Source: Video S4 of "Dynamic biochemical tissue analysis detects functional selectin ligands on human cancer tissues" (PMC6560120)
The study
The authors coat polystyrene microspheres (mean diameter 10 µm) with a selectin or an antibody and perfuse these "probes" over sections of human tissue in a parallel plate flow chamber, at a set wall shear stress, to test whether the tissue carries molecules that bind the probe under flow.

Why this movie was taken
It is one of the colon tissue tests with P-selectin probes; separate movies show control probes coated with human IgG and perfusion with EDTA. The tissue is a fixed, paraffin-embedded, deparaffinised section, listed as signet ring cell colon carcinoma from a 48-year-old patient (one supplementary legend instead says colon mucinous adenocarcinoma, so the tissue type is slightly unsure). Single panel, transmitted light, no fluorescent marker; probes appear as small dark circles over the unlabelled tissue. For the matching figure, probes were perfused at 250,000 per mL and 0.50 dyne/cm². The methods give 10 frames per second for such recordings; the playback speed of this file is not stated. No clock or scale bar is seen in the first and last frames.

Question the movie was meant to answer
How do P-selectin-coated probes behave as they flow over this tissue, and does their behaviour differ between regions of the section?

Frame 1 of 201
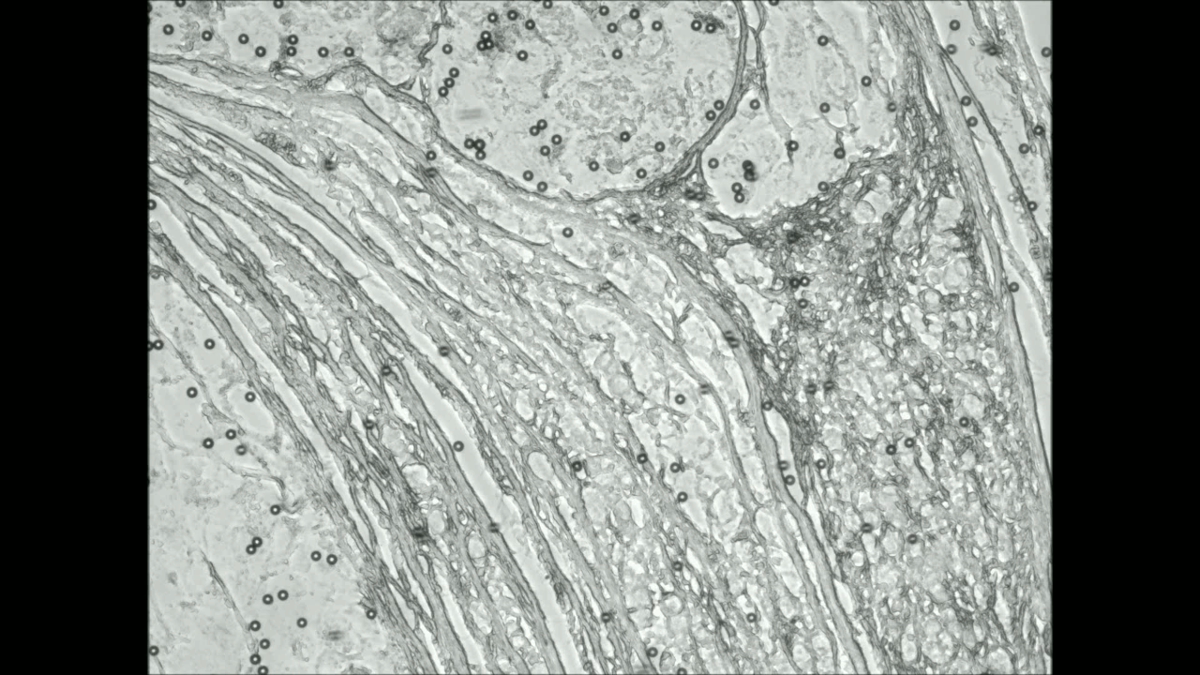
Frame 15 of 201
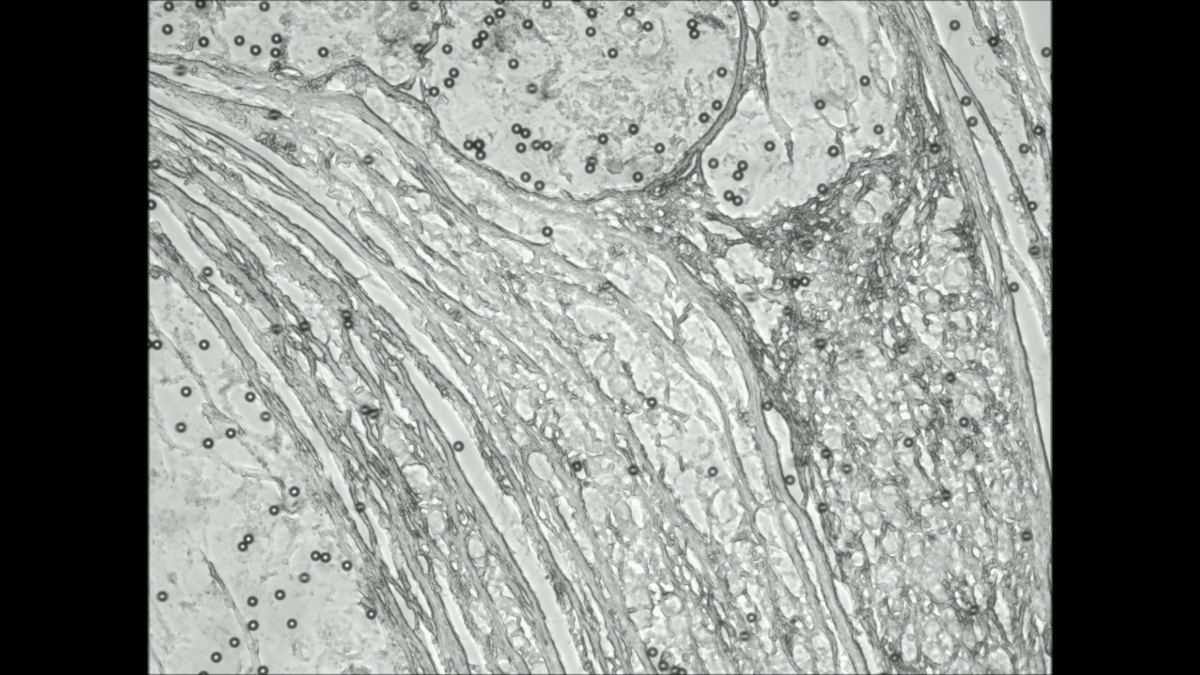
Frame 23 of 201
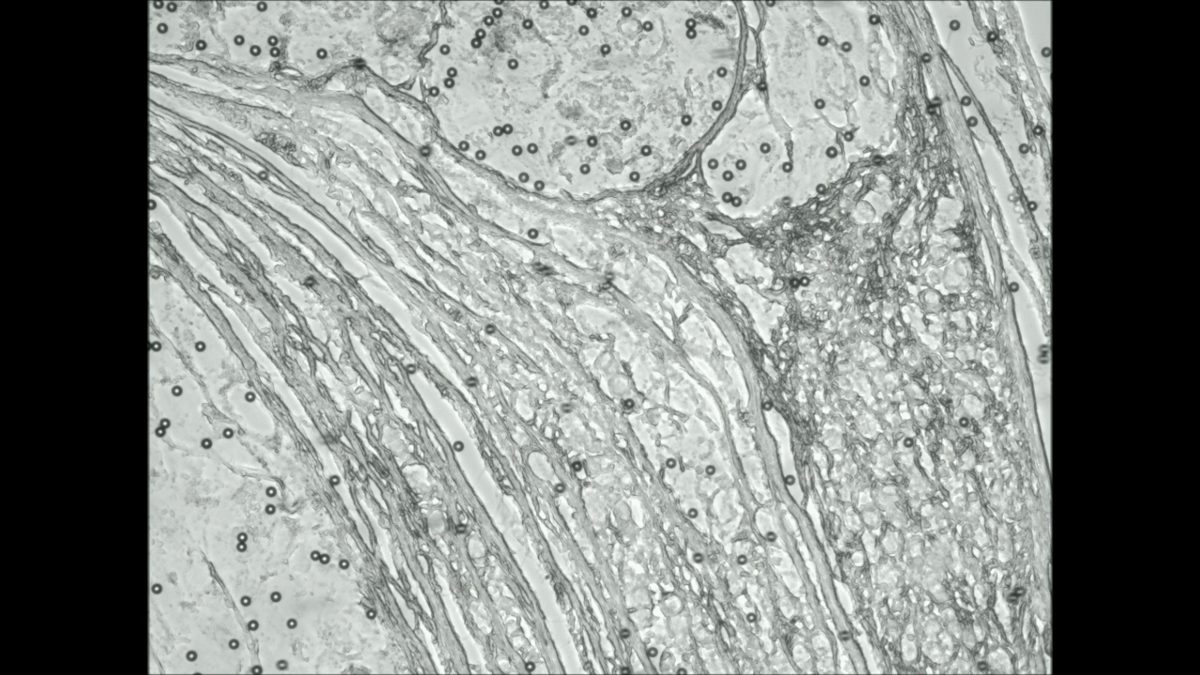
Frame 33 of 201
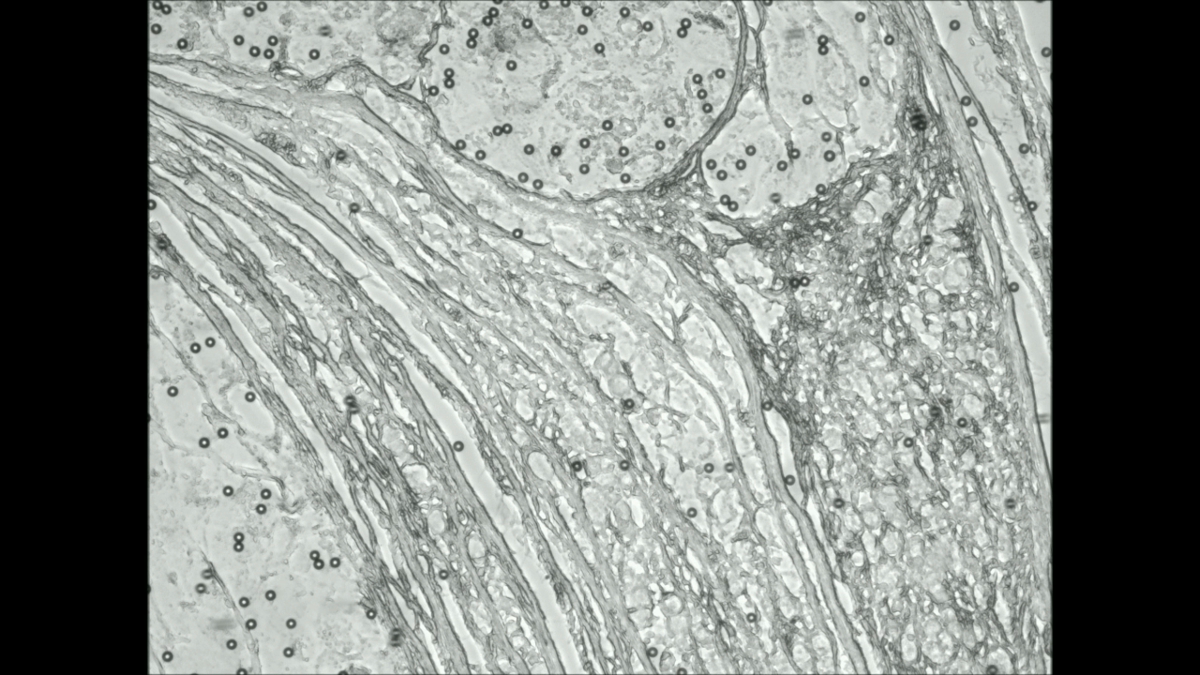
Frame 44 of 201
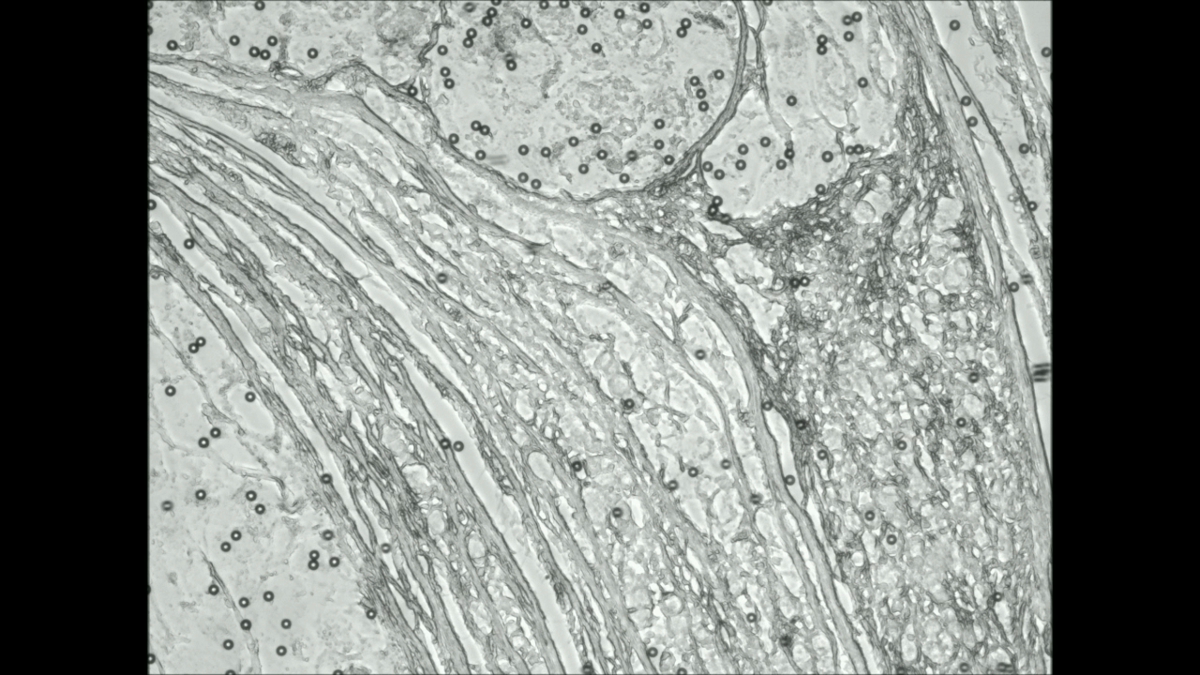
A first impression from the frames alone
Passing probes seem too fast to be touching the tissue if the stated shear and frame rate both apply. Unbound probes cover about four to five diameters per frame. With 10 µm probes at 10 frames per second, that is about 400-500 µm/s. At 0.50 dyne/cm² in a water-like medium the shear rate is about 50 per second, so a 10 µm bead grazing a flat wall should move below about 250 µm/s. Either most passing probes travel with their centres about 8-10 µm above the wall, or each frame here covers more time than 0.1 s, or the local shear is higher than nominal. The first would explain why so many probes cross even the pools uncaught, as contact rather than ligand would limit capture. The second would change every absolute speed and duration in my notes.

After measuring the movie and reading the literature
Passing beads outrun stated flow but stay low
All 183 unbound beads tracked in this film move faster than the stated flow force and frame rate allow for a bead touching the tissue, yet they steer around stuck beads and skim close to the surface, so the stated flow or time scale is probably off rather than the beads being out of reach.

First, the limits: no bare-glass film, flow rate, channel height or timestamps are available, so the cause of the mismatch cannot be tested here.

The question was whether unbound P-selectin probes pass too high to touch the tissue. The speed observation is real. In-focus free probes advance a median of 54 px per frame over 183 tracks, or 540-680 µm/s at 10 fps, depending on whether bead size or figure scale bar sets the scale. A bead in contact at 50 per second cannot exceed 250 µm/s; 183 of 183 tracks do, as do 114 of 114 in the EDTA film.

The height reading does less well. The film also holds blurred probes high in the channel moving 300-590 px per frame, with a sharp upper edge and few counterparts in a shifted-frame control. They outpace the in-focus layer about 11-fold, a ratio independent of clock and scale. In a parabolic profile this puts in-focus centres near 6 µm for a 254 µm channel, or in near contact for 127 µm; 9 µm would cap the ratio near 7.5. Those heights are my assumption. In addition, passing probes rarely cross stuck ones: 21 crossings against 54 expected, strongest for the slower probes, 4 against 24.5, and repeated in the EDTA film. This shows that they travel low enough to collide, though alone it allows centres up to about 15 µm. Faster tracks probably run higher.

At nominal shear even midplane probes should reach only 1.6-3.2 mm/s, yet at 10 fps they reach 6-7 mm/s. So clock or shear label is off. EDTA release begins around frames 158-164, near the legend's 15 seconds at 10 fps. The separately clocked 175 fps film also runs fast: none of 31 passing events lasted beyond 3 kept frames, where about 6 are expected at its ceiling, though many are high beads; two near-focus passages give about 1400-1850 µm/s.

Against a simple story, that excess is larger than the main film's, while the HECA-452 film at the same stated shear is slower. Flow or timing evidently differs among recordings.

Best reading: probes skim the tissue in flow about two to four times stronger than labelled (60%); a 0.2 s frame interval is the chief rival (22%). Confusing full with half channel height would give fourfold, but that is a guess.

The text, Figs 1-4 and the supplement parts read give no passing-bead speed. Reading near-wall beads from a velocity peak is established (PMC5059681). What remains is a calibration caution: where probes stick within this film is unaffected, while absolute forces and durations deserve checking against pump, chamber and camera records.

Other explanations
1. Frame interval about 0.2 s instead of 0.1 s (22%). For: with a 254 µm channel it removes the mismatch (needs 0.19-0.24 s); it also leaves beads low. Against: EDTA onset would be about 32 s rather than 15 s, although that is another file; the 175 fps film is too fast as well.
2. Centres 8-10 µm up at nominal shear (8%). For: gives the near-wall speed; wide speed spread shows some beads are higher. Against: ratio about 11; and at nominal shear the fastest beads could reach only 1.6-3.2 mm/s, but reach 6-7 mm/s at 10 fps. Avoidance of stuck beads is compatible with 8-10 µm, so it does not exclude this rival alone.
3. Pixel scale wrong by twofold (under 5%): bead size and scale bar agree within 20%.
4. Tissue relief raising shear locally (under 5%): top, middle, bottom speeds 56, 54, 52 px/frame.
5. Specific cause of high shear: full height used where 3Q*mu/(2W*H^2) needs half height gives exactly 4 times (about 12%, a guess that fits only the 127 µm case). Compressed gasket, pump setting or 37 C viscosity (at most about 1.45 times) may contribute.

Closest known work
PMC5059681 (opened by passages) is nearest: microspheres in a laminar flow chamber, settled beads identified by the velocity peak, Goldman near-wall theory, and tilting to vary height, showing height governs capture. Same: the velocity peak marks the near-wall layer. Differs: 4.5 µm beads, defined surfaces, 50 fps, set shear; no test of a published shear label.
PMC5345883 (opened by passages): same laboratory's L-selectin tissue assay; no channel height or free-bead calibration in the passages read.
PMC4694797 (opened by passages): microsphere rolling model using a hydrodynamic velocity.
PMC11894259 (opening of abstract only).
Left as new: only a mismatch in this data set, a calibration caution rather than biology.

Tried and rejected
Doublet spacing gave no clean calibration peak. The first displacement histogram was noisy but showed the free-probe peak. Linked speeds above about 90-110 px/frame likely include false links and are not used for medians. The first streak script returned nothing and was rerun. Focus was too weak as a height gauge (2.96 vs 2.92 px). IgG near-wall tracking gave only 6 tracks. MOESM3 and HECA-452 chains were not length-filtered like the main tracks. Measurements against the reading: twofold speed differences among films; crossings are reduced, not abolished (21 remain, and 8 vs 18 in the fastest class); in the 6-10 px band fast main tracks show no deficit (14 vs 9); high streaks also show a mild deficit (117 vs 141), so the test is not perfectly specific.

